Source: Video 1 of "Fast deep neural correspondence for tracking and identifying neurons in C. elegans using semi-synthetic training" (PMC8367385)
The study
The authors train an artificial neural network (fDNC) on simulated arrangements of worm neurons, then test how well it matches neurons over time within one animal and between animals, from their positions.

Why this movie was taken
It shows the algorithm applied to an earlier calcium imaging recording of the head of one freely moving C. elegans (strain AML310). Neurons carry nuclear tagRFP and nuclear GCaMP6s; tagBFP additionally marks AVAL and AVAR, but the algorithm did not see it. Only the tagRFP channel is shown, so brightness here is not a calcium signal. Each frame is one optical plane, chosen from each volume to contain neuron AVAR (pink label). The other labels are numbers assigned by fDNC: green if the neuron lies in the displayed plane, white if it is up to two planes above or below. Recorded at 6 volumes/s, 200 planes/s; time in seconds at top left; no scale bar.

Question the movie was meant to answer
As the animal moves and its head changes shape, does each label stay with the same neuron?

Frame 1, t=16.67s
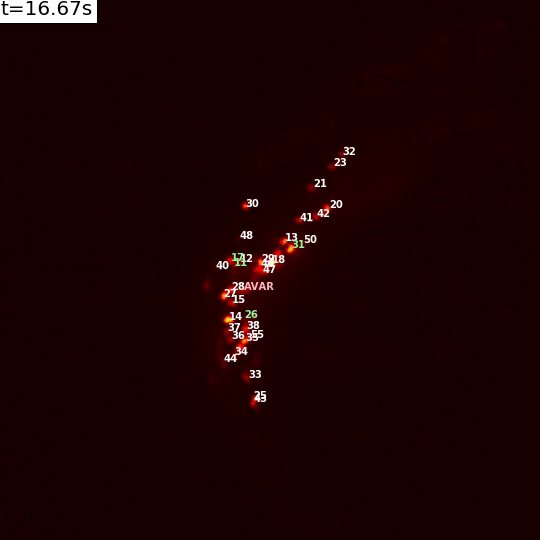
The worm's head holds most of its neurons, packed into ganglia around the pharynx and nerve ring, where they integrate sensory input and drive movement. Nuclear tagRFP marks each cell body as a separate spot and hides the neurites; its brightness reflects expression level and focal depth, not activity. AVAR is one of a pair of command interneurons known from other work to promote backward crawling, so following it through behaviour matters for reading its GCaMP signal. When body-wall muscles contract on one side, the head bends and the soft tissue shifts, moving nuclei together or apart while they largely keep their neighbours. The test is whether those relationships alone let fDNC keep each identity.

At this moment the head is clearly bent: the nuclei follow an arc that turns near AVAR, with a crowded stretch on either side of it and a sparser file (20, 21, 23, 32) at one end. That file and the faint haze beyond it probably point toward the body, but one frame cannot settle this or show the direction of crawling. Most labels sit beside a nucleus; 48 and 50 have little signal, perhaps because their cells are dim or out of plane, and one faint nucleus near 27 and 28 appears unlabelled. The crowded cluster around 18, 29 and 47 is where swaps seem likeliest.

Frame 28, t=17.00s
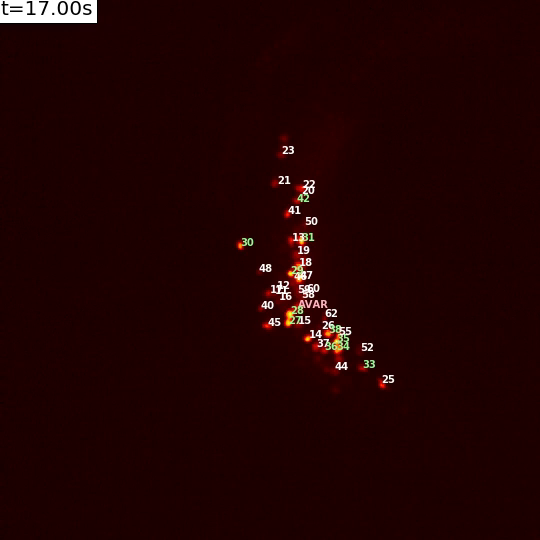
The head has swung through roughly 40° in a third of a second without changing its bend much. Both arms of the neuron chain turn the same way around AVAR, the angle between them stays nearly constant, and neuron 30 keeps its distance from AVAR. The soft tissue at the bend is therefore moving almost as one piece, probably because body-wall muscles are bending the worm elsewhere along its length.

Different neurons now share AVAR's plane: 27–30 and 33–36 enter it, while 11, 17 and 26 leave. This suggests a slight roll or tilt of the head, although a different slice through AVAR could do the same.

Most identities hold: 13/31, 41/42/20 and 27/28/15 keep their arrangement. The faint nucleus near 27, previously unlabelled, now carries 45, a number not in use before. Beside 25, the overlapping label 43 has dropped out. A faint nucleus beyond 23 is probably the one called 32 before, now unlabelled.

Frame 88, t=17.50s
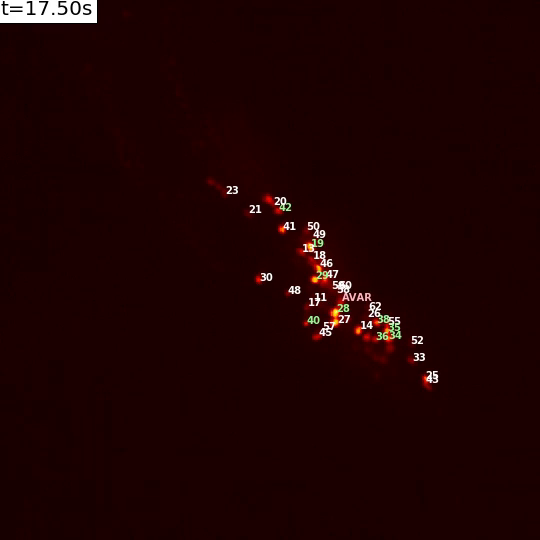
The head is straightening. The neuron arms on either side of AVAR open from roughly 130° to nearly 170°, probably because body-wall muscle on the inner side relaxes while the opposing side shortens. Most of the change is in the 41/42/20/23 arm, which swings 30–40°. The arm toward 25 turns about 10° the same way, then returns almost to its starting direction. Neurons 20 and 35, across the inside of the bend, spread apart by about a tenth, while 30, on the outer side, keeps its distance from 28. This is local bending, unlike the earlier near-rigid swing.

Most labels follow their nuclei, but the crowded file between 13 and 29 probably slips. The bright nucleus beside 13 changes from 31 to 19, the next from 19 to 18, and the one above 29 from 18 to 46, although the nuclei keep their order. Labels 25 and 43 again share the end spot, as they did at 16.67 s.

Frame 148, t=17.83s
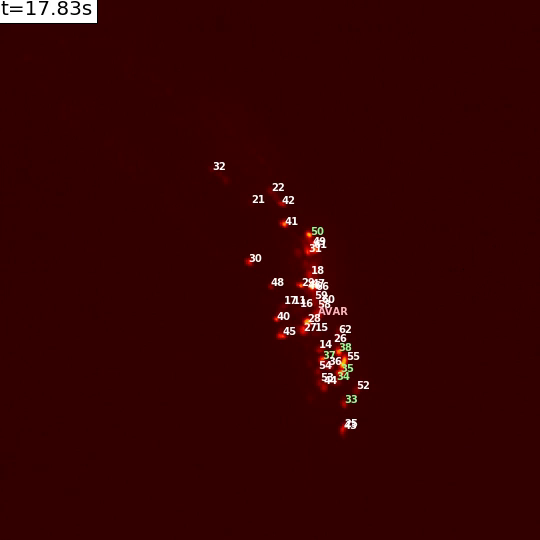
The head has passed through straight and begun bending the other way, toward neuron 30's side. The 33/25 arm swings about 33° steadily around AVAR, the middle group (30, 45) turns about 24°, and the far file, out to the nuclei near 23 and 32, only 13–20°. That graded rotation means the tissue is curving, not just turning. Neurons 30 and 45, now on the inner side, draw 2–6% closer to 25. Muscle on this side is probably shortening while the opposite side relaxes; in other work, head motor neurons such as SMD and RMD drive this alternation, but their activity is not shown here.

Isolated identities (30, 40, 45, 28, 33) hold. In the file above 29, the nucleus once called 31 has gone 19, 61 and back to 31, and its neighbours' labels also shift, which strengthens the case for mislabelling over real cell rearrangement. The nucleus called 20 is now probably 22. Several cells left unlabelled near 36 now carry 37, 44, 53 and 54.

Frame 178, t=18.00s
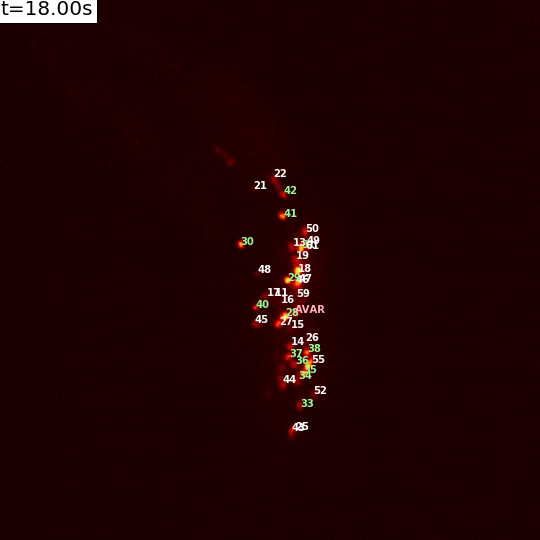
The head's bending towards neuron 30's side has paused, and the tissue is now swinging as one piece. In 0.17 s both arms, and 30, 40 and 45, turn 12–14° around AVAR in the same direction, while the far pair formerly near 32 lags slightly at about 11°. Neurons 30, 41 and 45 keep their distances from 25 within about 2%, so tissue on the inner side is not shortening further. Bending elsewhere along the body probably carries the head round.

AVAR's plane now includes 28–30, 36 and 40–42, while 50 dims as it leaves. A small tilt or a different slice through AVAR could explain this.

The crowded file regains its t=17.00 s order: 31 beside 13, then 19, then 18 above 29. Identities that slip and return without nuclei trading places point to matching errors. fDNC compares the neurons of each volume with those of a reference volume (PMC9584436), so errors need not accumulate. Coverage still fails locally: the far pair and the cells formerly labelled 53 and 54 are visible but unlabelled.

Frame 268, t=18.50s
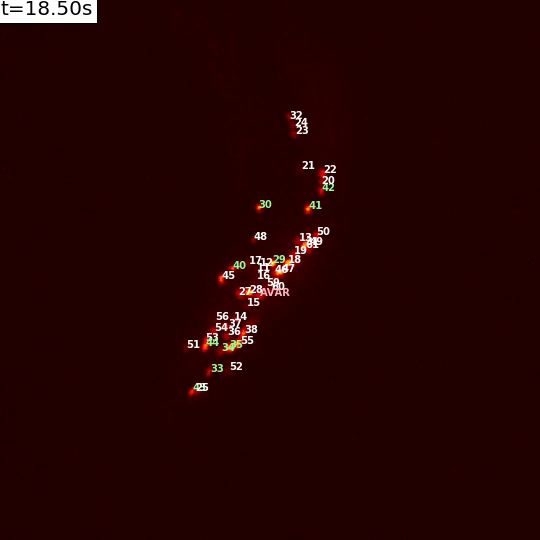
The head keeps its shape while being swept round, so the bending force probably acts outside this region. Around AVAR, the 33/25 arm turns about 33° in half a second and 30, 41, 42 and the far file 35–39°, at a steady 11–14° per volume. Neurons 30 and 41 keep their distances from 25 to within about 2%. The faint haze beyond 32 turns by a similar amount; if it is body tissue, the pivot lies further back, where body-wall muscle would be driving the swing.

Nuclei 43 and 44 come into AVAR's plane and 44 brightens, while 28 and 36–38 leave it, consistent with slight tilt or a different slice.

Stable geometry suits matching by position: isolated identities hold and the 31/19/18 order persists. Labels 20, 23, 24, 32, 53 and 54 return, and 51 marks a previously unlabelled nucleus. The far labels drop out once and return unchanged, suggesting missed matches rather than swaps. Assignments near AVAR (58, 60) still flicker.

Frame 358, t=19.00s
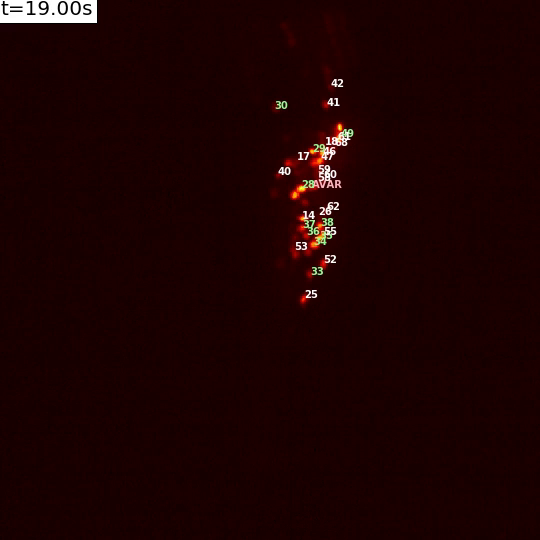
The head first unbends and then swings back, undoing the curvature built up near 17.83 s. For one volume the 33/25 arm stops while 30 and the 41 file turn another 7–8° around AVAR, so the slight curve toward 30 disappears. Everything then reverses: the 33/25 arm turns about 31°, most of it in the last volume, against 31° for 30 and 28° for 41 over the same third of a second. That is mainly a swing, with a few degrees of bending away from 30's side at the end. Neurons 41 and 50 draw 15–20% closer to AVAR while 30 stays within 2–3%, so tissue on their side is probably being compressed by muscle shortening there; a simple tilt should foreshorten both sides.

Some tilt or roll probably accompanies this: 41 and 42 dim and leave AVAR's plane, while the nucleus previously called 50 brightens.

Labels fall from nearly 50 to about 30. About ten go in the first volume, when the front arm hardly moves, so fast deformation is not the only cause. Bright nuclei previously called 27 and 50 are unlabelled, as are 45 and the faint far pair, so focus alone cannot explain the loss. Identities 25, 28, 30, 33 and 40 hold; 17 has probably slipped to a neighbour.

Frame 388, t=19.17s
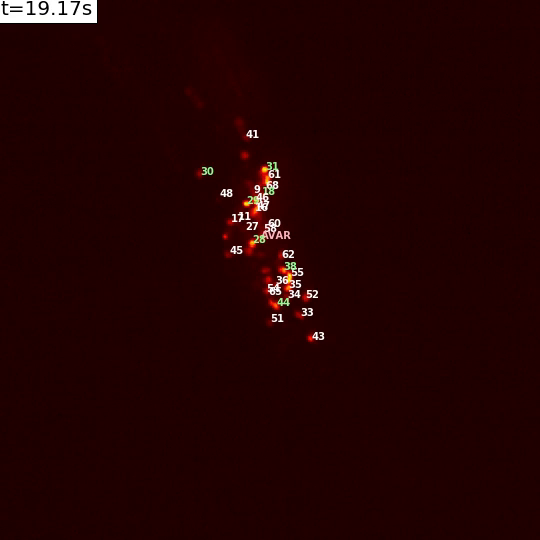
The head keeps bending away from neuron 30's side, and faster. In one volume the arm through 33 to its end nucleus turns 27–30° around AVAR, up from about 22° in the volume before; 30 and the 41 file turn 18–21°, and the far pair about 17°. This gradient again means curving added to a swing, probably from muscle shortening opposite 30. Distances from AVAR to 30, 33 and the 41 file change by only about 2%, so the closeness of the file reached at 19.00 s is kept rather than increased.

Label 41 has slipped outward onto the nucleus that carried 42, and the bright inner nucleus that carried 41 is now unlabelled; the spacing from that inner nucleus to the bright one at the top of the crowded file is unchanged. That bright nucleus, called 50 until 18.83 s, is now 31.

Identities 28, 29, 30 and 33 hold and 45 returns, but 40's nucleus loses its label, and 27 lies off its bright nucleus. The nucleus called 25 now carries 43 at an unchanged distance, suggesting a swap, although 43 is a known neighbour. Rotation this fast may distort each volume during scanning and hinder matching.

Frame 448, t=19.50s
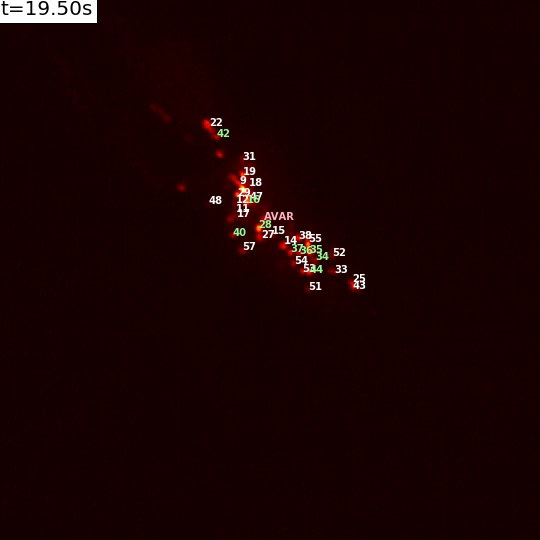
The head is still sweeping away from neuron 30's side, but its regions now take turns. First the 33-to-end-nucleus arm nearly stalls (2–4° around AVAR) while 30 and the 41/42 file turn about 12°, unbending the head slightly. In the next volume that arm swings 22–26°, the others only 9–14°, so the bend returns. Muscle tension opposite 30 probably eases and then rises again, superimposed on a swing driven further along the body.

During the rebend, the 41/42 nuclei come about 10% closer to AVAR while 30 keeps its distance. This suggests shortening on the inner side, although local tilt could contribute, since 31's nucleus dims as 42 enters the plane.

Label 41 returns to its own inner nucleus at 19.33 s, with 42 outside it in their earlier order, and then disappears while that nucleus stays visible. Identities 28, 33 and 44 hold; 40 and 27 return. The end spot now carries both 25 and 43, perhaps two touching nuclei. The nucleus called 45 becomes 57, and isolated 30 is visible but unlabelled.

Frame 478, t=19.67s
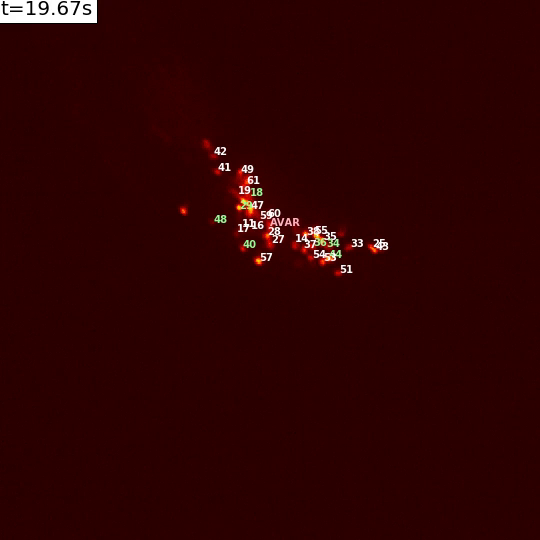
The head keeps bending away from neuron 30's side, and the curve deepens. In one volume the arm through 33 to the end pair turns 22–24° around AVAR, neuron 57 about 18°, the nucleus formerly called 30 about 11° and the 41/42 file 8–10°. The concave angle narrows from roughly 156° to 143°. The span from 42 to the end pair shrinks about 8%, but only 2% when measured from 30, which fits muscle shortening opposite 30 better than a whole-head swing.

Some roll or tilt probably accompanies this: relative to other nuclei, 30 and 57 brighten, while the 42 file dims and leaves AVAR's plane.

Labels 25, 28, 33, 40, 51 and 57 hold. The end spot now looks like two touching nuclei, supporting separate identities for 25 and 43, and 48 gains a faint nucleus. Matching still slips in the crowded file, where 31 and 19 probably become 49 and 61. The nuclei of 30, 22 and 52 remain visible but unlabelled.

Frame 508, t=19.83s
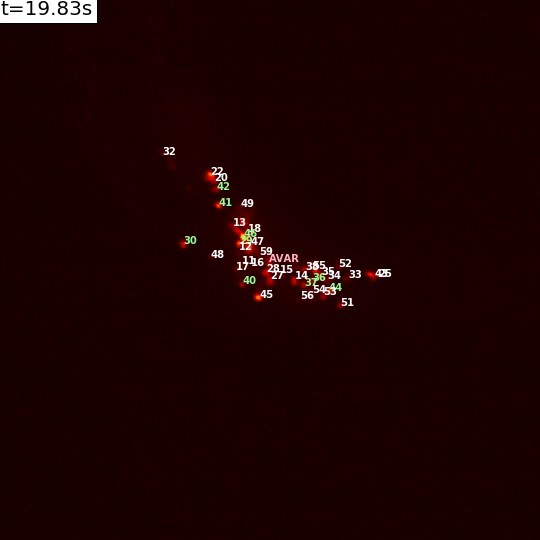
The sweep has stopped and the head now simply folds. In one volume the end pair beyond 33 turns about 4° around AVAR, while 30, 41 and the 22/20 nuclei turn 2–4° the opposite way and 45 barely moves. The concave angle narrows from about 143° to 135°, slower than before. The span from 22/20 to the end pair shrinks 3–4%, but from 30 only about 1%, as expected if muscle opposite 30 is still shortening. The whole group also shifts, although a moving stage could cause that.

The earlier tilt probably reverses: 41 and 42 brighten and enter AVAR's plane, while 48 leaves it.

Labels rise from 33 to 40 in this sharper bend, suggesting that rapid motion, or the tilt, hinders matching more than curvature itself. Labels 20, 22, 30, 32 and 52 return, and 57 reverts to 45, exposing an earlier mismatch. Label 49 keeps its place over a much dimmer nucleus, and 61 disappears. Labels 25 and 43 exchange order although their two touching nuclei look unchanged, so this is probably a swap.

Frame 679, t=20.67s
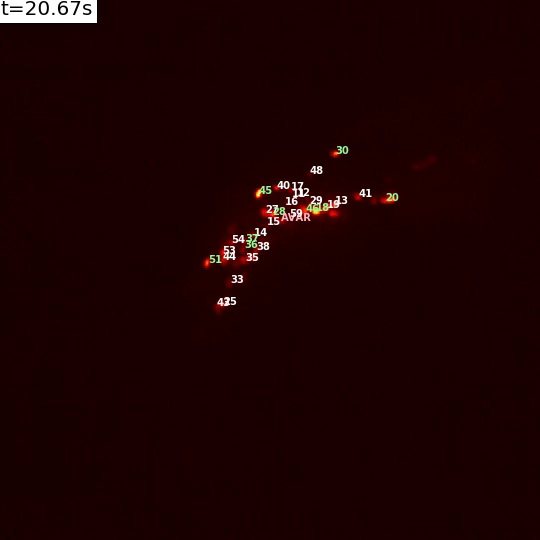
The head has reversed its sweep and now swings back fast while keeping its bend. In 0.83 s the arm through 33 to 25/43, neurons 30 and 45, and the 41/20 file all turn about 115–120° around AVAR, roughly 13–32° per volume. The concave angle wavers between about 128° and 150° but ends close to where it began. The bending muscle opposite 30 therefore probably holds its tension while contraction elsewhere in the body carries the head round. The trunk lies beyond 32: a dim band as broad as the head continues there, whereas the head narrows at 25/43. A thin streak ahead of 25/43 is much narrower than the worm and separates from the head by 20.33 s, so it is probably a mark on the substrate, not the body.

Neuron 51 brightens and enters AVAR's plane as 40, 41 and 44 leave, perhaps through slight roll.

Labels 28, 45 and 51 follow their nuclei. Label 30 drops out twice and returns to the same cell, while 41 twice slips outward and recovers. Coverage fluctuates between about 30 and 40 labels and is high during one of the fastest turns, weakening my link between rapid motion and lost matches. The far pair remains mostly visible but unlabelled.

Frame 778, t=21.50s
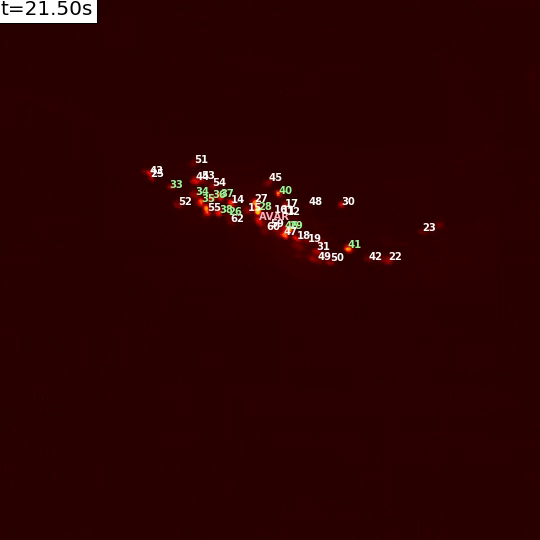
The head unbends while the swing carries it round, then slows once nearly straight. In 0.83 s the 25/43 end turns about 76° around AVAR, 45 about 58°, 30 about 42° and 41 about 35°. More than half of the end's turn comes by 21.00 s. In the next volume it turns about 15° while the rest barely moves, and the concave angle opens from about 134° to nearly 180°. The span from 25/43 to 41 lengthens by nearly a fifth, but to 30 by only 1–2%. Muscle opposite 30 has therefore probably relaxed, perhaps with elastic recoil of the cuticle.

Outer-side 30, 45 and 51 leave AVAR's plane as 33–38 and 41 enter, largely reversing the previous change and favouring roll.

Labels rise from 31 to 42, coinciding with straightening and slowing, which this interval cannot separate. Label 13 briefly takes 41's nucleus before 41 returns, the 31/19/18 order reappears, and the far pair regains 23 and 32, though 32 drops out again.

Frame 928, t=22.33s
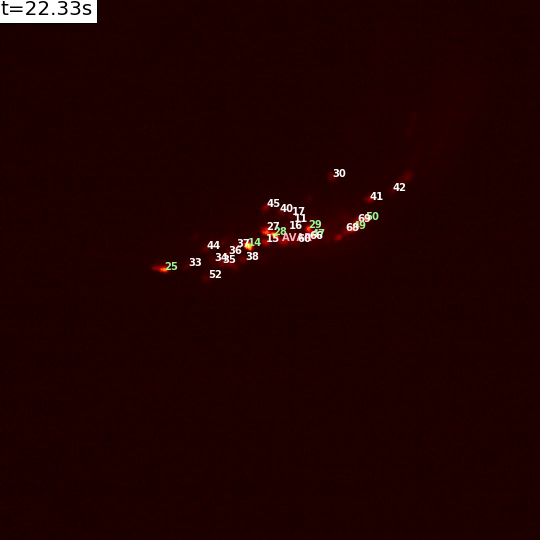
The head's sweep ends, stalls and then reverses. All regions first drift another 3–6° around AVAR in the old direction, then pause for about one volume. From 21.83 s the far side leads, with 30 and 41 turning about 10° while 25 turns about 5°. Everything then swings together at 16–19° per volume, as far as the far pair near 23 and 32. The straight head acquires only about 10° of curvature toward 30, and the 25–30 span stays within about 2%, so local muscle shortening is slight. The trunk, a broad dim band with lengthwise lines beyond the far pair, curves toward 30's side, so its muscles are placed to carry the head.

Neurons 14, 25, 49 and 50 enter AVAR's plane as 33–38 and 41 leave, suggesting tilt.

Isolated identities 25, 30, 33, 40, 41 and 45 survive the reversal. Label 28 slips for one volume at 22.00 s, lying away from its bright nucleus beside AVAR while 27 vanishes, and both are back at 22.17 s. Labels fall from about 42 to 30 as the swing accelerates: 22's bright nucleus and the far pair are unlabelled, 42 slips inward once and recovers, and 18, 19 and 31 disappear from the crowded file as 68 and 69 appear.

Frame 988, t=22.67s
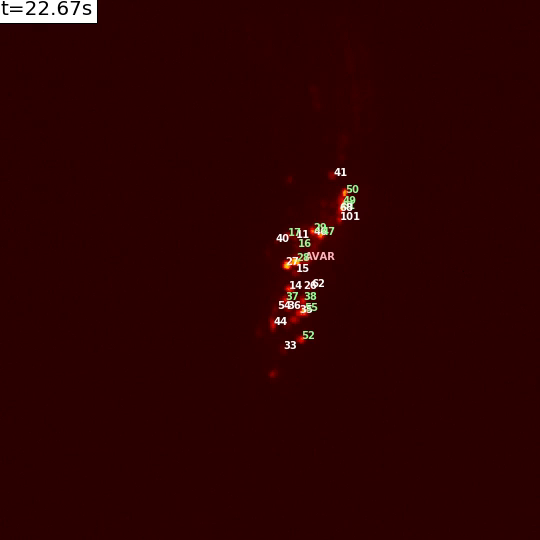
The head whips round faster than in any turn so far and then starts bending away from neuron 30's side. In the first volume everything turns 21–25° around AVAR; in the next, the arm through 33 to the end nucleus turns about 36° while 30, 41 and 50 turn only 23–25°. The slight curve toward 30 has passed through straight to a few degrees the other way. Neurons 41 and 50 draw about 10% closer to AVAR while 30 stays within 2%, so muscle opposite 30 is probably shortening, though tilt may contribute. The haze beyond 41 turns less, roughly 40°, as expected if it is the trailing body.

Neurons 25 and 41 leave AVAR's plane as 37, 38 and 52 enter.

Labels stay near 30. Identities 28, 33, 40, 41 and 44 hold, and 52 drops out and returns. The nuclei of 30 and 25/43 are visible but unlabelled. In the crowded file, 31, 19 and 18 return for one volume, then disappear as 49 returns and 101 appears, again suggesting mismatches.

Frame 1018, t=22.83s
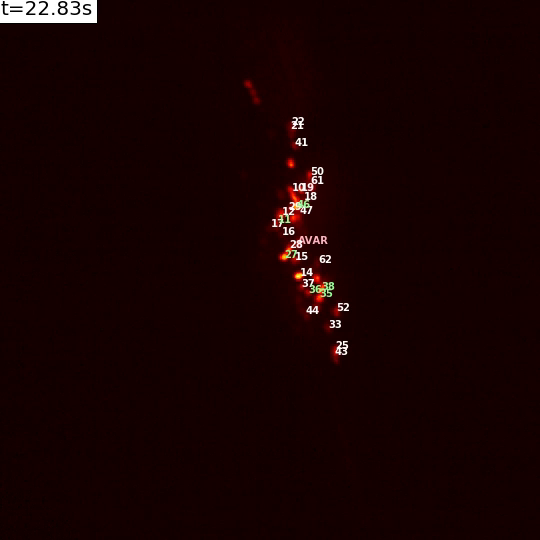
The head keeps whipping round and folds more tightly away from neuron 30's side. In one volume the arm through 33 to 25/43, with 14 and 44, turns 32–34° around AVAR, while 50 and the far pair turn only about 20°. The nearly straight head gains 10–15° of curvature. The span from 25/43 to 50 shrinks about 7%, whereas to 30's faint, unlabelled nucleus it does not shrink. Muscle opposite 30 is therefore probably still shortening, added to a swing driven further along the body.

The far pair brightens while 50 and 52 dim and leave AVAR's plane, so some tilt or roll is likely.

Label 41 slips outward onto a dimmer nucleus, and the bright nucleus it marked at 22.67 s is unlabelled. Followed without its label, that bright nucleus itself comes 8–9% closer to AVAR while 30's does not, in keeping with shortening on the inner side. Identities 14, 27, 33, 44 and 52 hold, and 25/43 return at the end. In the crowded file 18 and 19 replace 68 and 101; 40 drops out.

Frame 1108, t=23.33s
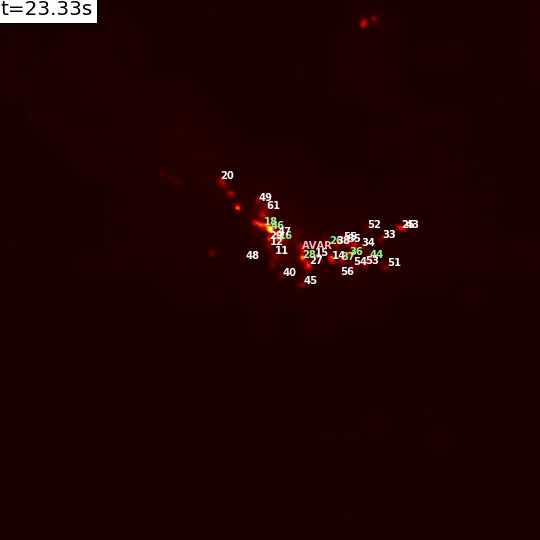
The head's fast swing slows while it folds further away from neuron 30's side. The 33-to-25/43 arm turns about 35°, 32° and then 15° per volume around AVAR, while 30 and the inner nucleus of the 41/20 file turn only about 22°, 23° and 10°. The concave angle narrows from roughly 164° to 136°. The span from 25/43 to that inner nucleus shrinks about 15%, but to 30 only about 4%, so muscle opposite 30 is probably still shortening. The far pair and haze turn less, again favouring a trailing body there.

Outer-side 40, 45 and 51 reappear, suggesting slight roll. Two unlabelled bright spots also enter on the concave side, perhaps neurons elsewhere in the body, though nothing connects them to the head.

Labels 28, 33, 44 and 52 hold, and coverage rises before partly falling again. One nucleus goes from 50 to 31 to 49 without trading places. Label 41 returns to its inner nucleus at 23.00 s, slips outward again at 23.17 s, then vanishes although the inner nucleus stays bright. Neuron 30 is labelled once.

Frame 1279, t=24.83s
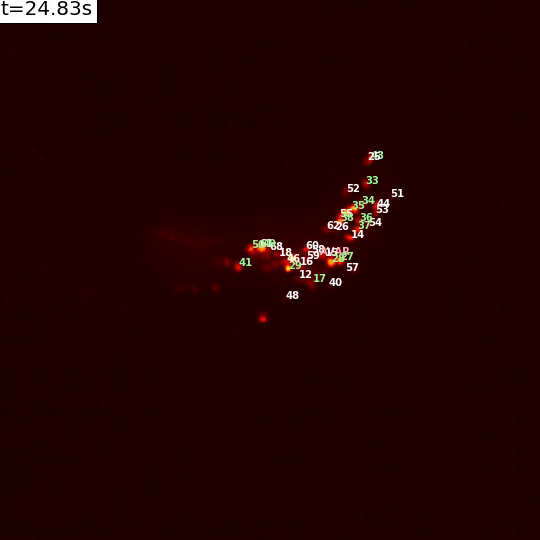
The head's swing slows and then stops while its bend deepens a little more. Around AVAR, the 33-to-25/43 arm turns about 13° and then 10° per volume, and 30 and the inner 41 nucleus 9–12°. The record then jumps from 23.67 to 24.50 s; across the gap everything has turned another 20–30°, and in the last third of a second it barely moves, so the stop falls within the unseen stretch. The end arm has gone about 52° in all and the 41 file about 41°, so the concave angle narrows by roughly 10°. Muscle opposite 30 is therefore probably holding tension and perhaps shortening slightly, although the spans from 25/43 to 30 and to the inner 41 nucleus hardly change. The far nuclei beyond 41 turn nearly as much, placing the main drive further back along the body.

Neurons 33–38 and 43 join 41 and 50 in AVAR's plane. With both arms entering it, the head probably lies flatter, though a different slice could contribute.

Identities 33 and 44 largely hold, but at 23.50 s labels around AVAR slip: the bright 27/28 nuclei are unlabelled with 28 lying beside them, 40 and 45 probably each sit one nucleus inward, and 45's own nucleus is bare. They are back in place at 23.67 s. Label 41 moves among adjacent nuclei before ending on the inner one, and 45 becomes 57 again. Neuron 30 stays visible but unlabelled even when the head is still, so fast motion alone cannot explain its loss.

